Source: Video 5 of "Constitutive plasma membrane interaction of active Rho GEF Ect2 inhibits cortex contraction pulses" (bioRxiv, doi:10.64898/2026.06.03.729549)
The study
The authors express active forms of Rho-activating proteins (GEFs) in human U2OS osteosarcoma cells in interphase and film Rho activity and myosin at the attached cell surface. They compare Ect2, a GEF best known from cell division and normally held in the nucleus in interphase, with GEF-H1, a GEF of the Lbc family.

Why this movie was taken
To follow a GEF and Rho activity together in the same living cell. Left panel: constitutively active GEF-H1 (EGFP-GEF-H1 C53R). Right panel: constitutively active Ect2 (EGFP-ΔN-Ect2), which lacks its N-terminal autoinhibitory region and nuclear localization signal. Green is the GEF; magenta is the Rho activity sensor (mCherry-tagged Rhotekin Rho-binding domain), which moves from the cytosol to the plasma membrane when it binds active Rho. TIRF microscopy shows only the thin layer next to the glass. One frame every 20 s; the printed clock runs from 00:00 to 19:40 min:sec. Scale bar 20 µm.

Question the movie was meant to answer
How do the GEF signal and the Rho activity signal behave in space and time in each cell, and how do the two signals relate to each other?

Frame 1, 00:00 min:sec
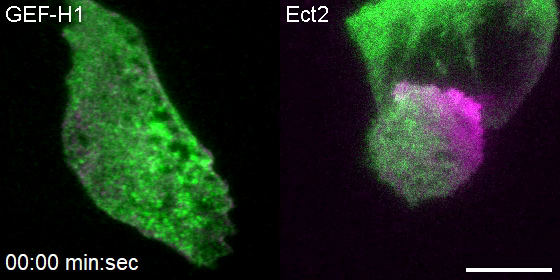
Rho works as a membrane switch: a GEF loads it with GTP, GAPs turn it off, and active Rho drives actin assembly and, through ROCK, myosin II contraction. GEF-H1 is normally restrained on microtubules, a hold that C53R is known to weaken; Ect2 is normally autoinhibited and stored in the interphase nucleus, and ΔN removes both restraints. With both GEFs freed, the experiment asks how each one patterns Rho at the attached cortex. In other work, GEF-H1 is recruited to the membrane by active Rho, so Rho can bring in its own activator, while delayed inhibition through myosin turns this into pulses [PMC7710677].

At the start, the GEF-H1 cell is spread and elongated, with the GEF across its basal surface, patchy and richest toward one end, and only faint patches of Rho sensor, mostly near the margins. The rounded Ect2 cell is already polarized in both signals: Rho sensor crowds one side of its cortex, strongest on one shoulder of the edge facing its neighbour, exactly where Ect2 is thinnest. Ect2 is about four times denser around the adjoining corner and flank, and the two overlap only near that corner. Local Rho activity thus need not mirror local Ect2 abundance. The rounding probably reflects high contractility, but one frame cannot show that. The neighbour carries abundant Ect2 and little sensor signal, possibly because it expresses little sensor.

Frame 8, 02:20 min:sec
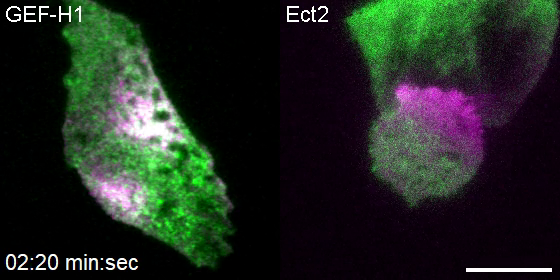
The GEF-H1 cell has fired local bursts of Rho activity, which fits an excitable system with positive feedback. Rho sensor first gathers faintly along one long margin by about 00:40 to 01:20. A second focus appears near the opposite margin around 01:40, and both intensify and spread steeply in the last 40 s. GEF-H1 rises with the sensor, most clearly at the second focus, where it was sparse beforehand. Active Rho is therefore probably recruiting its own activator, although 20 s sampling does not settle which rises first. The GEF-rich tapered end stays quiet, so abundant GEF-H1 alone does not trigger a burst. The cell outline has barely changed, so contraction is not yet evident.

The Ect2 cell instead keeps one Rho zone on the same side. Its strongest spot fades while activity evens out along the edge facing the neighbour, toward the corner that was rich in Ect2. Ect2 along that edge falls by about half as Rho activity holds there, which argues against comparable Rho-driven recruitment of this GEF and suggests that it is lost from cortex where Rho is active.

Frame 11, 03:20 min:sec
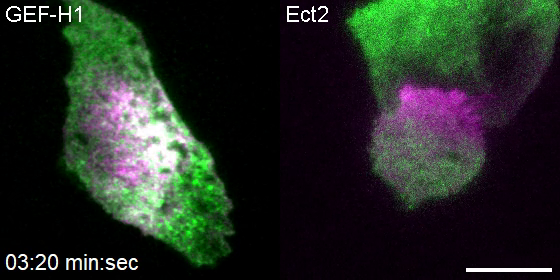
The bursts in the GEF-H1 cell now travel as waves. The two foci spread inward from opposite margins and join across the middle of the basal cortex by 03:00 to 03:20. Near its starting margin, the second focus loses Rho sensor as its peak moves several micrometres inward, so activity is propagating with local shut-off behind it rather than simply expanding. Delayed inhibition, perhaps through actin, myosin or GAPs, could explain this, but none is visible here.

On the inward side of this wave, sensor dominates, while GEF-H1 looks prominent toward the GEF-rich end. Most of that offset is the cell's standing GEF gradient: compared with the level before the burst, GEF-H1 has risen in the same places as Rho, without a clear lag at this sampling. That is what fast recruitment by active Rho predicts. The first focus extends toward the GEF-rich end, most of which stays quiet. The cell outline is nearly unchanged.

The Ect2 cell keeps its Rho zone beside the neighbour, but the zone creeps, its centre having shifted some 30° around the cortex since the start. Ect2 is not enriched in it. Its Rho pattern thus changes far more slowly than GEF-H1 activity reorganizes.

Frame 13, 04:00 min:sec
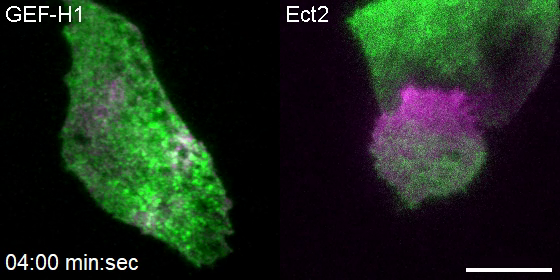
The GEF-H1 cell has shut its Rho burst down. The merged waves break up within 20 s into a fading patch toward the far end, a strong one beside a long margin next to the GEF-rich end, and a weaker one near the opposite margin; by 04:00 only remnants of these are left. The waves therefore died out instead of settling into a stable zone. GEF-H1 falls in step with the sensor: both keep about three fifths of their gain at 03:40 and under a fifth at 04:00. The GEF-H1 still plentiful across the central cortex is about what was there before the burst, so active Rho probably held only the extra GEF. That this resting GEF does not keep Rho on suggests that inhibition wins, probably through GAPs or reduced GEF activity, perhaps leaving the cortex briefly refractory. The outline changes little, so strong contraction is still not evident.

The Ect2 cell keeps its Rho zone beside the neighbour, but the zone spreads along one flank and weakens somewhat on the other. Ect2 stays relatively sparse there and thins on the flank that Rho is entering, so this slow shift does not follow GEF accumulation.

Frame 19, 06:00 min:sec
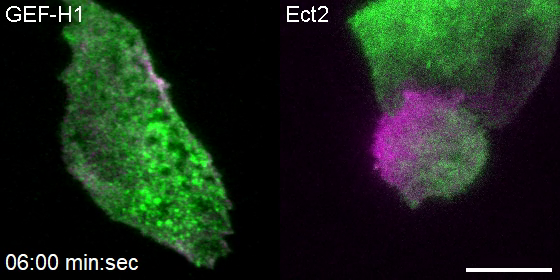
The Ect2 cell's Rho zone migrates around the cortex. Rho sensor rises along one free flank while fading on the opposite shoulder of the edge facing the neighbour, and in these 2 min the zone's centre turns through roughly 55°, about 10 µm along the margin. Contact therefore cannot be the only positional cue. The zone is moving into cortex that was among the richest in Ect2 at the start; Ect2 does not gather there as Rho rises but thins out, and it builds up instead on the shoulder that Rho has left. Earlier Ect2 may prepare cortex for Rho activity that then removes it, or a slow inhibitor or other GTPase-linked change may displace both.

The GEF-H1 cell stays mostly quiet after its burst, then starts again locally. Faint sensor appears along one long margin by about 05:00 and sharpens into a narrow strip by 06:00, although a membrane fold could add to it. GEF-H1 remains abundant and punctate toward the tapered end without matching Rho activity, again showing that GEF abundance alone is not the trigger.

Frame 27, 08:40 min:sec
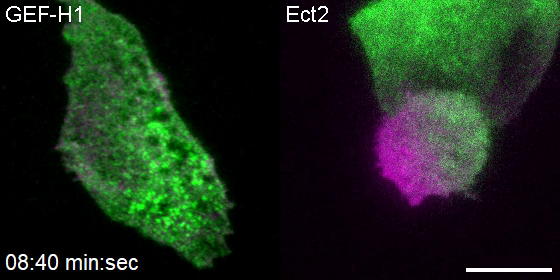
The Ect2 cell's Rho zone keeps moving around the cortex as one coherent domain. Over 2 min 40 s, Rho sensor drains from the edge facing the neighbour, while the peak slides along the free flank to the far margin. Contact is therefore not needed to maintain the zone. Ect2 shows the inverse pattern: it becomes more prominent on the vacated shoulder and sparser at the newly active far margin. Active Rho, or the cortex it builds, probably displaces or excludes Ect2, which could be a negative feedback that keeps the zone moving. A moving inhibitor acting on both is also possible. The vacated edge becomes smoother and rounder, perhaps as local tension relaxes.

The GEF-H1 cell makes only abortive starts. The marginal strip fades by about 07:00, making a fixed fold a less likely explanation, and a small focus at the opposite margin lasts only briefly. Neither spreads, although GEF-H1 remains plentiful, so activity probably stays below threshold or inhibition persists.

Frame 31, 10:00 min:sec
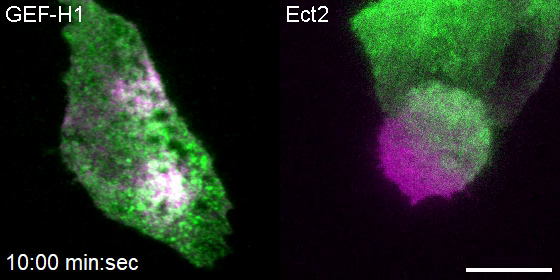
The GEF-H1 cell fires again, about seven minutes after its first burst, so its cortex has recovered and can re-excite. Rho sensor brightens at one long margin from 09:00 and spreads inward by 10:00. A separate focus emerges around 09:20 inside the GEF-rich end and climbs steeply over the next 40 s. The cortex between them stays mostly quiet, suggesting independent ignition rather than one spreading wave. GEF-H1 brightens with the sensor in both places, again as expected if active Rho recruits its activator. The GEF-rich end is therefore excitable after all: its earlier silence probably reflected inhibition, or GEF held in an unproductive pool, rather than a lasting inability to fire.

The Ect2 cell shows no such burst. Its Rho zone slides further along the far margin, while Ect2 prevails on the vacated side, sharpening their separation. The Rho-poor edge bulges about 2 µm toward the neighbour, plausibly because its cortex has relaxed while the Rho-rich side contracts, though myosin is not shown.

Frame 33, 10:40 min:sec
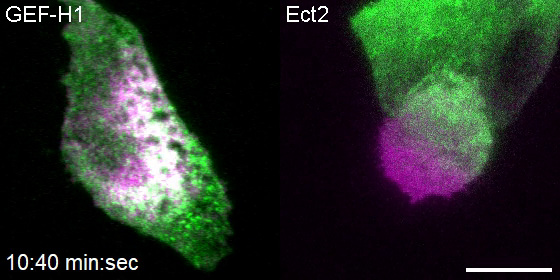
The GEF-H1 cell turns its two separate ignitions into one large wave. Rho sensor spreads from both foci and closes a gap of several micrometres within 40 s, so the quiet cortex between them was excitable. GEF-H1 rises over its resting level in the same places and at the same time as Rho. The sensor dominates visibly on the side advancing into the cell's middle mainly because little GEF-H1 rests there to begin with. This again fits active Rho recruiting its activator, quickly compared with the 20 s between frames. The tapered tip and the adjacent margin keep punctate GEF-H1 without a matching Rho rise, so much of that GEF may sit in an unproductive pool. The cell outline barely changes.

The Ect2 cell keeps its Rho zone on the far side, opposite the Ect2-rich cortex. Its Rho-poor edge now pushes an irregular, Ect2-containing protrusion about 3 to 4 µm further toward the neighbour. That speed fits a pressure-driven bulge through relaxed cortex, although local actin-driven spreading is also possible; neither actin nor myosin is shown.

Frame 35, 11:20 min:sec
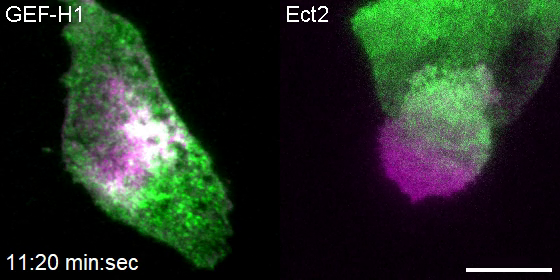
The GEF-H1 cell's wave is now extinguishing from behind while its front still advances. Over 40 s the cortex nearest the tapered end loses Rho sensor, and the wave's rear retreats by up to about 10 µm. Sensor also fades from the arm reaching toward the opposite end, leaving the strongest activity mid-cell. Sensor-dominant signal moves a few micrometres into the previously quieter cortex ahead. The vacated rear keeps abundant, punctate GEF-H1, but only at about its resting level; the GEF gained during the burst leaves as Rho switches off. Front and rear carry similar GEF gains for the same Rho signal, so the order seen in the merge, Rho then both then GEF, reflects the standing GEF gradient rather than slow recruitment or release. Inhibition still overrides the resting GEF. Depletion of active Rho's effectors would not by itself explain the loss; GAPs remain likely.

The Ect2 cell holds its Rho zone on the far side while its Rho-poor, Ect2-rich edge broadens toward and alongside the neighbour, one corner extending about 3 to 4 µm. Continued expansion opposite the Rho zone suits front–rear polarity, with weak cortex yielding or spreading there. Faint sensor at the new corner is too weak to call renewed Rho activity.

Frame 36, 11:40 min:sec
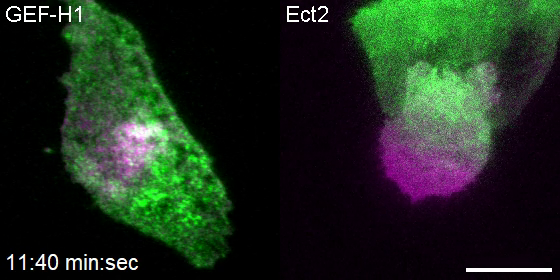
The GEF-H1 cell is now shutting down its second burst. Within 20 s, the Rho wave collapses to a patch in the middle of the cell: sensor disappears from the arm reaching toward the opposite end, and the rear edge retreats a few micrometres further from the long margin. The front no longer gains ground, and its sensor-rich cortex dims too, so inhibition has probably caught up with it. GEF-H1 drops in parallel, about a quarter of each signal's gain remaining, which again fits GEF held only while Rho is active. The GEF-rich band behind the shrinking patch is close to its resting level. Punctate GEF-H1 toward the tapered end barely changes, supporting a separate, unproductive pool.

The Ect2 cell keeps its Rho zone on the far side while its Rho-poor edge squares off. The second corner pushes roughly 3 to 4 µm along the neighbour in 20 s. This fast, local advance, without a matching Rho rise, suits bleb-like yielding of weak cortex, although rapid actin-driven spreading or new contact with the glass could contribute.

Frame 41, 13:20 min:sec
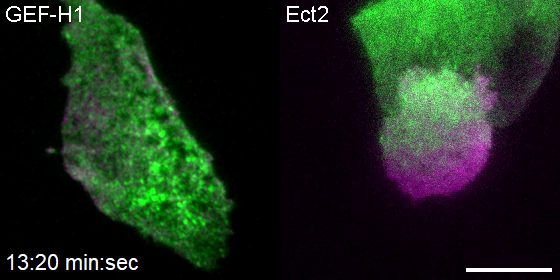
The Ect2 cell's Rho zone sweeps on around the cortex, faster than before. Over 100 s, Rho sensor drains from the flank where it had been strong and climbs the opposite one, turning the zone's centre through roughly a quarter of the perimeter. Ect2 again becomes prominent on the vacated flank and stays sparse where Rho is rising, so the inverse relation travels with the zone. This fits Rho-linked exclusion of Ect2, or a moving inhibitor. Ect2 reaches its highest level in the Rho-poor protrusion around 12:20. The protrusion stops advancing after 12:00, pulls back slightly and rounds off; one corner becomes ragged and relatively sensor-rich. Returning Rho activity may be contracting it, but folded membrane or a thin overlap with the neighbour could also explain the signal.

The GEF-H1 cell loses its last Rho patch by 12:00, within 20 s, and GEF-H1 falls there too. A weak focus of both signals then appears at the near long margin but fades by 13:20, and a faint strip at the opposite margin does not spread. Abundant punctate GEF-H1 remains without a burst, consistent with a second refractory period.

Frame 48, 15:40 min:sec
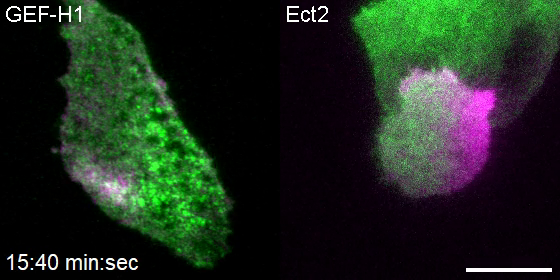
The Ect2 cell's Rho zone continues its journey, climbing the second flank and reaching the corner beside the neighbour. Together with the earlier shifts, it has now travelled most of the way around the cell. Rho sensor drains from the far margin while Ect2 becomes relatively prominent there, so their inverse relation moves with the zone. The ragged corner loses its outer fringe, draws into a compact point and becomes the most Rho-rich cortex. This supports Rho-driven contraction and weakens my earlier overlap explanation, though myosin is not visible. From about 15:00, sensor also edges the older protrusion as Ect2 falls, possibly signalling renewed Rho activity there; membrane folds could contribute. The vacated far flank rounds outward slightly, as relaxed cortex might.

The GEF-H1 cell ignites again near one long margin at about 14:40. GEF-H1 and sensor rise together by 15:00, then the peak shifts a few micrometres toward the GEF-rich end. The burst remains local, so surrounding cortex is probably still partly refractory.

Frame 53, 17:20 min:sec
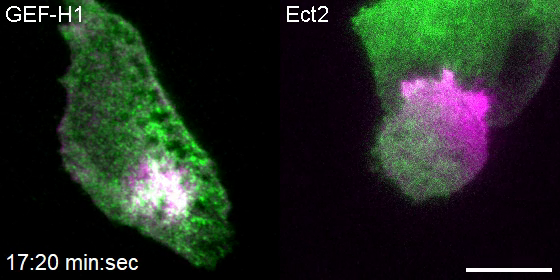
The Ect2 cell's Rho zone has come full circle, returning to the edge facing the neighbour about 17 minutes after it began there. Rho sensor spreads from the corner across the protrusion and drains from the lower flank, while Ect2 falls on the newly active side and prevails on the opposite one. Rho is thus rising in the protrusion some 5 min after Ect2 peaked there, and Ect2 is lost only as Rho arrives. That order fits Ect2 priming the cortex slowly, although it does not prove it. The protrusion's edge pulls back about 2 µm between pointed remnants that probably stay attached. This supports renewed Rho activity and contraction over folds alone.

The GEF-H1 cell's local burst smoulders until 16:40, then escalates in 40 s into a patch roughly 14 µm wide. Its centre shifts about 7 µm in that time, from near the margin into the GEF-rich end, so surrounding cortex has regained excitability. GEF-H1 rises with Rho, sensor still fringing the inward side. GEF puncta outside the patch, including those at the tapered end, do not clearly dim, so they give no sign of supplying the burst; the extra GEF more likely comes from the cytosol.

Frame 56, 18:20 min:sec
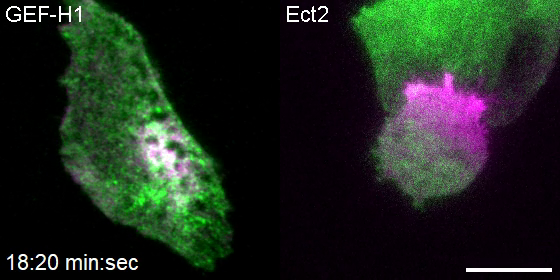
The GEF-H1 cell's third major burst has become a travelling wave that is already burning out. Its Rho patch moves about 9 µm in 60 s, away from the GEF-rich end and alongside the opposite long margin, entering cortex that held clustered GEF-H1 but little active Rho. GEF-H1 gain travels with it. The sensor-rich inward fringe fades by 18:00 without advancing, as expected if it only marks where Rho activity reaches GEF-poor cortex. Behind the patch, Rho sensor drains and GEF-H1 settles back toward its high resting level there, so local inhibition silences Rho without removing the resting GEF. By 18:20 the patch is smaller, dimmer and fragmented around spots lacking both signals, perhaps where membrane lifts from the glass.

The Ect2 cell keeps its Rho zone facing the neighbour while sensor drains further from the adjoining flank and Ect2 prevails opposite. The Rho-rich edge retracts roughly 1 µm further, leaving a narrow, probably attached remnant, as contraction would. Small Ect2-containing points emerge at the Rho-poor far margin, perhaps local protrusion there.

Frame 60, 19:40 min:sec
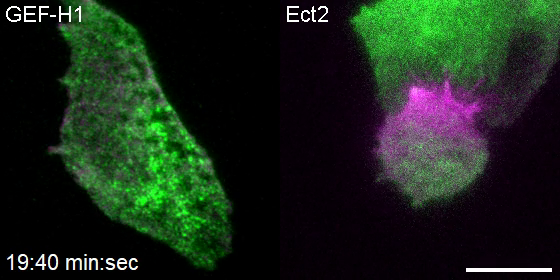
The GEF-H1 cell extinguishes its third major burst. The Rho patch travels roughly 11 to 13 µm further from the GEF-rich end by 19:20, shrinking as it goes, and is gone by 19:40. GEF-H1 gain shrinks with it, leaving clustered GEF-H1 near its resting level along the vacated track, as expected if active Rho recruits its activator and inhibition then silences both. A thin projection appears at the opposite margin, but the cell's attached area has varied by only a few percent throughout, so these brief bursts probably produce little sustained contraction.

The Ect2 cell's Rho zone keeps circulating. Sensor drains from the second flank and rises on the free flank it entered first, apparently beginning another lap in the same direction. Ect2 prevails on the vacated flank, preserving the inverse relation. The Rho-rich edge retracts another 1 to 3 µm between thin, probably attached remnants. The far-margin points did not grow, weakening my protrusion idea.

Overall, GEF-H1 rises and falls with Rho in transient waves, whereas Ect2 is sparse within a persistent, roaming Rho zone, peaking at each place some 5 to 6 min before Rho does. What removes Ect2 as Rho arrives remains unseen.

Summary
Rho is a membrane switch that GEFs turn on; its active form drives actin assembly and, through ROCK, myosin contraction. The GEF-H1 cell behaved as an excitable system. Rho ignited at local foci, spread as waves and shut down in three major bursts (about 01:40–04:00, 09:00–12:00 and 14:40–19:40, peaking about 7 min apart), with quiet intervals containing only abortive starts. GEF-H1 rose and fell in step with Rho on top of a standing GEF gradient, suggesting that active Rho quickly recruits its activator until delayed inhibition wins. The cell barely changed shape.

The Ect2 cell instead kept one persistent Rho zone that circled its periphery, from the edge facing the neighbour (00:00), along a free flank (06:00), to the far side (10:40), up the other flank (15:40) and back by about 17:20, with a second lap apparently beginning by 19:40. It moved unevenly, slowest at the neighbour. Ect2 was lost from the zone and peaked at each place about 5–6 min before Rho did. The Rho-poor edge protruded around 10:00–12:00 and retracted when Rho returned, consistent with contraction, though myosin was not shown.

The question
The movie answers clearly for these two cells. GEF-H1 and Rho rise and fall together in transient waves (02:20–04:00, 10:00–11:40, 17:20–19:40), with no lag resolvable at 20 s sampling; the sensor-rich fronts and GEF-rich rears in the merge mostly show the resting GEF gradient. Abundant punctate GEF-H1 can also sit without Rho activity (06:00). Ect2 and Rho are nearly in antiphase: Ect2 is sparse in the roaming zone and prevails opposite (06:00, 10:40, 15:40, 19:40). The phase is slightly offset: Ect2 crests about 5–6 min before Rho, and its low point comes about 2 min after Rho's crest at most positions. Causes are untested. With one cell per GEF here, differing in shape and possibly expression, the contrast cannot be assigned to the GEF alone. However, another roaming ΔN-Ect2 cell from the same study shows the same antiphase with a lap of about 18 min, whereas one other ΔN-Ect2 cell shows no obvious roaming zone.

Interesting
1. The Ect2 cell's Rho zone circles in one direction, one lap in about 17 minutes, entering cortex where Ect2 has already peaked. Ect2 may prime Rho slowly and then be removed by it, or an inhibitor trailing the zone could keep it moving. The order is clear, the mechanism is a guess. In the other roaming cell, myosin follows Rho closely. Kymographs around many isolated cells, with ROCK inhibition or GAP depletion, would test it.

2. Ect2's inverse pattern may not mean molecular exclusion: a dense, Rho-built cortex could displace cytosolic Ect2 from the TIRF layer. Confidence in the pattern is high, in either cause low. Co-imaging an inert cytosolic fluorophore and a membrane marker, plus disrupting actin, would separate them.

3. GEF-H1 puncta near the tapered end persist without Rho activity and did not clearly dim during the bursts, so they probably do not feed them. They may sit on residual microtubules or vesicles. Confidence in their persistence is fair, in their identity low. Microtubule co-imaging, nocodazole and photoactivation of the puncta would show whether this pool ever exchanges with the active cortex.

